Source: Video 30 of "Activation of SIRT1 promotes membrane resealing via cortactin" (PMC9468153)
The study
The authors injure the plasma membrane of cultured cells and isolated mouse muscle fibres with a laser, film the response, and test the roles of the deacetylase SIRT1, its activator resveratrol and the actin-binding protein cortactin.

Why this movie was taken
It belongs to a test of resveratrol in cells with reduced cortactin. By text order, these are C2C12 mouse myoblasts given cortactin siRNA for 48 h and resveratrol (50 µM in the results, 30 µM in the methods; 12 h); the matching movie has vehicle (DMSO). The file has no label, so the exact condition is not certain. Green is FM 1-43, a membrane-impermeable dye in the medium, used to follow dye entry through damaged membrane. Single confocal view, 100x objective. A 405 nm laser hits a 1 µm x 1 µm area, normally at a concave free cell edge, 15 times over about 20 s. Protocol: images every 5 s for 20 s before injury, images during injury, then every 5 s for 4 min. No clock or scale bar.

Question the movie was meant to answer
In cells with reduced cortactin and given resveratrol, does dye enter after laser injury, where, and how does the signal change with time?

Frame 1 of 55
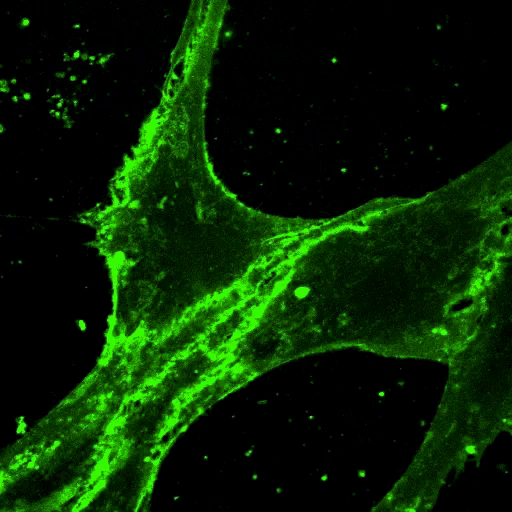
These adherent myoblasts depend on an intact plasma membrane to keep out the calcium-rich medium. When it tears, calcium influx normally triggers repair within seconds to minutes: vesicles and annexins gather at the hole, and cortical actin is remodelled to help close it. Cortactin supports that actin by binding filaments and the Arp2/3 complex, and in other cells its deacetylation by SIRT1 strengthens filament binding. If cortactin lies downstream of SIRT1, resveratrol should help little in cells depleted of it, which is probably what this movie tests.

FM 1-43 barely fluoresces in water but brightens in lipid. It therefore marks the outer leaflet while the membrane is sealed, and would light up the many internal membranes if it got in through a wound.

The cells look sealed now. The dye outlines their free edges and spiky protrusions, and is strongest in ruffled bands that run between the cell bodies, probably where neighbours overlap and membrane is stacked or folded. The broad cell interiors stay dim, with scattered spots that could be endocytosed dye or surface folds. The smooth concave edge spanning two cell arms is probably under tension from the cortex, and is a likely laser target, but no focal dye entry is visible there yet.

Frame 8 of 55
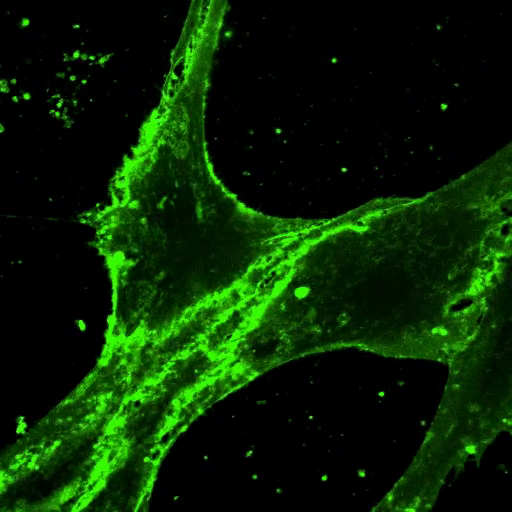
The myoblast has just been wounded at the concave edge, as the first note suspected. The zone just behind that edge loses about half its FM 1-43 signal in frame 6, most simply because the laser bleaches dye there. In the same frame a small FM 1-43 patch starts to thicken the thin membrane outline beside it, and by now it reaches a short way into the cytoplasm. The first patch therefore appears about 25 s in if frames are 5 s apart, which fits the protocol's switch from baseline to injury.

The likeliest reading is that dye is passing through a breach and binding the first internal membranes it meets, such as ER and vesicles. That binding would brighten the dye and slow its spread. Vesicles fusing or membrane folding at the wound could also add signal, and this dye alone cannot separate them from entry.

The bleached zone is already recovering while the deeper cytoplasm stays dim, so the damage is still local, and the edge keeps its curve. Calcium is presumably entering by the same route and starting repair, but nothing here reports it. Whether the cell is resealing depends on whether the patch stops growing.

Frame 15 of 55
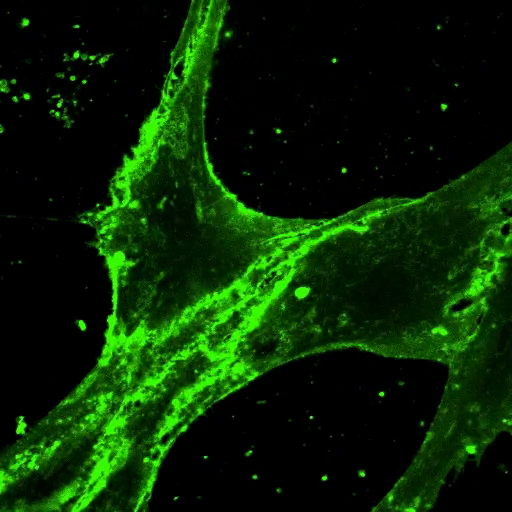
The wounded myoblast is taking up dye quickly, so the breach has probably not resealed. The small FM 1-43 patch at the concave edge has become a graded haze, brightest beside the membrane and fading steeply into the cell. It has overrun the zone that the laser bleached and spreads inward and along the edge toward the band where the cells meet. Dye that had already entered could spread this way, but the cytoplasm brightens without the edge patch fading, which favours continued entry.

Most of this uptake probably follows the laser series: the bleached zone was deepest in frame 6 and recovered from frame 7, and four minutes of follow-up at 5 s would fill about 48 of the 55 frames. The cell has had little time to repair, however, so this does not yet show that repair has failed.

The steep gradient fits dye binding to successive internal membranes, probably ER and vesicles. The cell beyond the bright band shows no matching rise, supporting the idea that this band marks a cell boundary. The wounded edge keeps its curve, so its cortex and adhesions still hold the cell's shape.

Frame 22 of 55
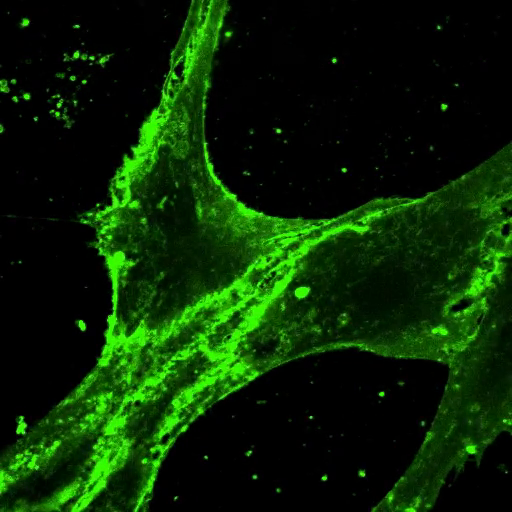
The wounded myoblast is still loading with FM 1-43, though more slowly than in the previous interval, and the breach has probably not fully resealed. The haze has strengthened and moved deeper, up into the base of the arm and down beside the cell-cell band. The gain is now larger a little way into the cytoplasm than right behind the wound, so incoming dye is increasingly carried past the membranes nearest the breach, which have already bound much of it. The advance is gradual, with no burst, and the patch at the edge stays bright. If dye already inside were only redistributing, that patch should tend to fade, although tightly bound dye could hold it.

The slowing could mean that the hole is shrinking or that the dye gradient driving entry is falling. Slow or incomplete sealing would fit weak actin support when cortactin is reduced, but one cell without its control cannot show that.

A dark region beyond the front is clearer now, possibly the nucleus, which has few internal membranes to bind dye. The neighbour brightens only slightly and remains dim, and the edge keeps its curve.

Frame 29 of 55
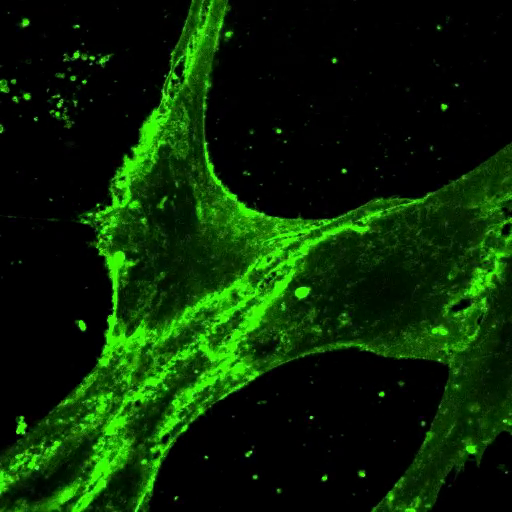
The wounded myoblast keeps loading with FM 1-43, but uptake is slowing, roughly 115 s after the first dye patch if frames are 5 s apart. The cytoplasm right behind the wound has nearly stopped brightening. Most of the gain now lies farther in: the deeper part of the wedge between the free edge and the cell-cell band fills in, the base of the arm brightens, and the front creeps on into the cell body. Internal membranes nearest the wound, probably ER and vesicles, seem close to balance with the dye passing through, while those farther in are still binding it.

The haze as a whole gains signal while the edge patch stays bright, so a small persistent leak remains likelier than redistribution alone. Much of the patch is at display saturation, though, which could hide a slow loss. In similar FM 1-43 assays a plateau of internal dye is read as repair and unabated rise as failure (PMC7432481). Here only the cytoplasm nearest the wound is levelling off, so prompt, complete resealing looks unlikely.

The dark region stays dim as its surroundings brighten, which still fits a nucleus or another membrane-poor zone. The edge has not retracted, so poor sealing has not cost the cell its shape.

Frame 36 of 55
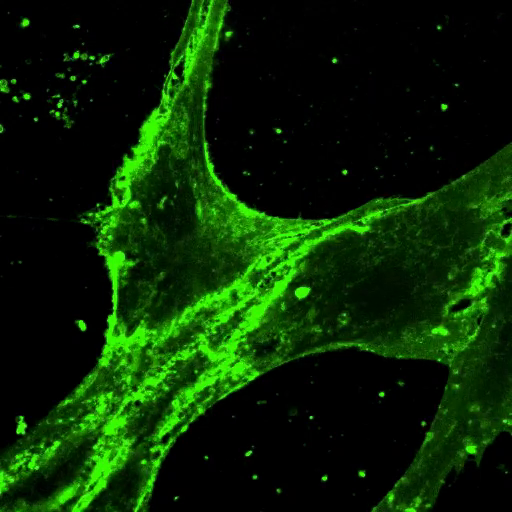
The wounded myoblast is still gaining FM 1-43, about 150 s after the first patch if frames are 5 s apart, but at roughly half the pace of the previous interval. The cytoplasm right behind the wound is now almost level. The gain comes from farther in, across the middle and deep parts of the wedge, beside the cell-cell band and at the base of the arm. Membranes near the wound are probably close to balance with the local dye, so what arrives is passed on to membranes deeper in the cell.

The local plateau is not a saturation effect, because this cytoplasm is well below the display's limit. It does not prove closure either: a small leak that only replaces the dye moving inward would also hold the level constant. Release of dye from the very bright edge patch after sealing could feed the deeper haze too, since saturation there would hide its loss. The neighbour bathed in the same dye rises far less, which argues against general endocytosis or a focus shift as the main cause.

The dark region stays dim and the edge holds its curve, so the slow loading still brings no visible collapse or retraction.

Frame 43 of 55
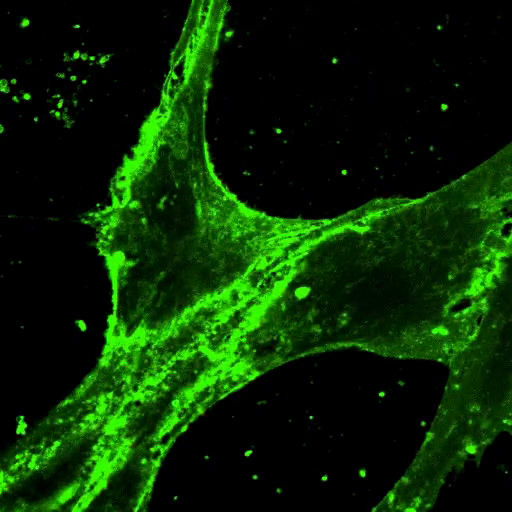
The wounded myoblast continues to take up FM 1-43 at about the same slow pace as in the last interval, roughly 185 s after the first patch if frames are 5 s apart. Uptake therefore has not reached a plateau. The cytoplasm right behind the wound stays almost level, while the haze thickens in the middle of the wedge, along the cell-cell band and into the deeper cytoplasm. The change is small but builds over successive frames.

Dye is thus still moving inward from the injured edge, and the gradient behind the wound is flattening. A small leak that keeps the near cytoplasm topped up would do this. So would a sealed edge whose bright patch slowly releases bound dye, and the patch cannot decide between them because much of it is saturated. The steady pace gives no sign that a hole closed during this interval.

The haze does not fade, so dye already inside is staying bound. The neighbour shows almost no gain, so general uptake or a focus change explains little of the rise. The edge still holds its curve.

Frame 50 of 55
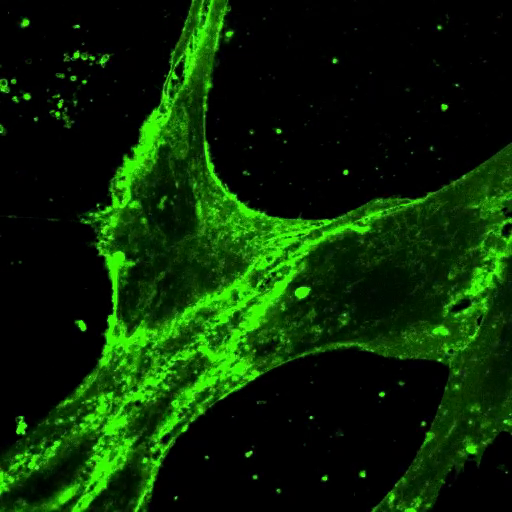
The wounded myoblast is still loading slowly, about 220 s after the first patch if frames are 5 s apart, at nearly the pace of the last two intervals. The FM 1-43 haze gains nothing clear beside the wound but continues to build in the middle and deep parts of the wedge, toward the dim region that may be the nucleus. The gain builds across the interval rather than appearing as a step.

The neighbour gains very little over the same frames, so general endocytosis or a slight focus change can account for only a small part of this. A small residual leak and slow spread of dye from the saturated edge patch both remain possible, so resealing cannot be dated.

The gradient has changed character. Behind the bright edge patch the haze is now nearly level across much of the wedge and falls off only beyond it, where early in the response it dropped steeply from the wound. That fits membranes near the wound having reached balance with the dye while deeper ones are still filling. The concave edge has not retracted, so the cell keeps its shape despite this prolonged loading.

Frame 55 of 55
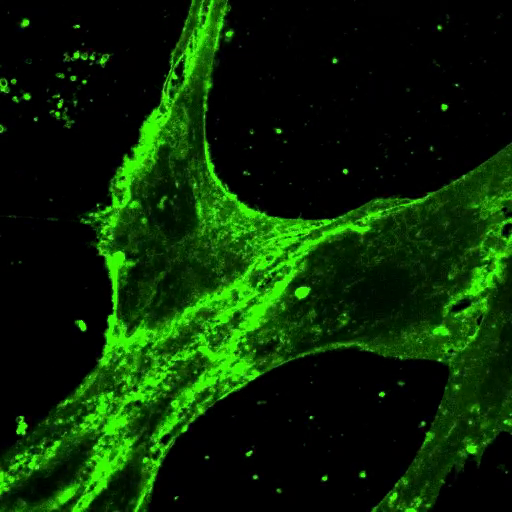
The wounded myoblast ends the movie loaded with FM 1-43 and still filling slowly. Over these last 25 s or so the haze beside the wound is level, while the deeper wedge, toward the possible nucleus, keeps gaining a little, somewhat more slowly than before. About 245 s after the first patch the dye is nearly even across most of the wedge and declines beyond it, so internal membranes, probably ER and vesicles, are holding what they caught.

Across the whole movie, dye entered at the concave edge, spread inward fast for about a minute and then ever more slowly, while the neighbour stayed far dimmer. Half of the final gain was reached about 70 s after the first patch. The prolonged rise argues against prompt, complete sealing. The slowing could be delayed repair, a small leak feeding nearly filled membranes, or redistribution after closure.

The edge neither retracted nor visibly bulged outward. In earlier C2C12 work, control cells built a convex membrane patch at the wound, whereas cells with SIRT1 inhibited stayed concave (PMC6594621). The shape here is closer to the second, but poor repair despite resveratrol would need the vehicle and normal-cortactin cells for comparison before it pointed to cortactin.

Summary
A sealed plasma membrane keeps FM 1-43 in the outer leaflet, so these myoblasts start with outlined edges and dim interiors (frame 1). A breach lets dye reach internal membranes, where lipid binding brightens it; calcium presumably enters too and triggers repair, but neither is reported here. Assuming 5 s per frame, the laser bleaches the zone behind the concave edge and the first patch appears there at about 25 s (frame 6). By 70 s (frame 15) a steep haze extends from it; uptake is fastest here, and half of the final gain is reached by about 95 s (frame 20). By 140 s (frame 29) the haze fills much of the wedge between the edge and the cell-cell band, and the cytoplasm right behind the wound has almost stopped brightening. Deeper cytoplasm keeps loading at a slow, nearly constant pace from then to about 245 s (frame 50), and a little more slowly to 270 s (frame 55). Internal membranes near the wound, probably ER and vesicles, seem to fill first and then pass dye on, so the gradient flattens behind the edge patch. The neighbour stays much dimmer and the wounded edge does not retract, so the cell's cortex and adhesions apparently hold while its barrier recovers slowly or incompletely.

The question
Dye does enter, at the concave free edge, then spreads inward and along the edge toward the cell-cell band. The signal rises for the whole movie, fast at first and slowly later, and does not fall. Frames 6, 8, 15 and 29 show entry and growth; frames 36 to 55 show a local plateau beside the wound with a continuing slow gain farther in. The movie answers these descriptive points clearly. It only partly addresses sealing: a long rise without an overall plateau argues against prompt closure, but the slowing could be repair, filled membranes or redistribution, and saturation of the edge patch hides its part. It cannot show whether resveratrol failed for lack of cortactin, because it is one cell of uncertain condition without its vehicle or normal-cortactin controls.

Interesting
1. The wounded cell has a few fine, roughly parallel strands beside the cell-cell band before injury (frame 1), and the cytoplasm around them gains further strands and grains by frames 43 and 55. They could be dye-loaded ER or vesicles aligned on actin or microtubules, or folded surface membrane. The increase is fairly clear; the identity of the strands is a guess. An ER marker with an actin or tubulin label would test it.

2. The wounded cell keeps a dim, oval region that stands out as the surrounding cytoplasm loads (frames 29–55), while bright spots within it persist from frame 1. It may be the nucleus, with spots from overlying surface or nuclear folds. I am moderately confident it is membrane-poor. A nuclear stain and z-stack would tell.

3. The concave edge carries a few fine spikes. One stands beside the target before injury (frames 2–5), so spikes as such are not a wound response; another is clear farther along the edge by frame 29 and still present later. They could be filopodia or membrane being shed during repair, or may have drifted into focus. My confidence that injury adds any is low. Faster z-stacks with labelled actin and an ESCRT-III marker, compared with uninjured edges, would test this.

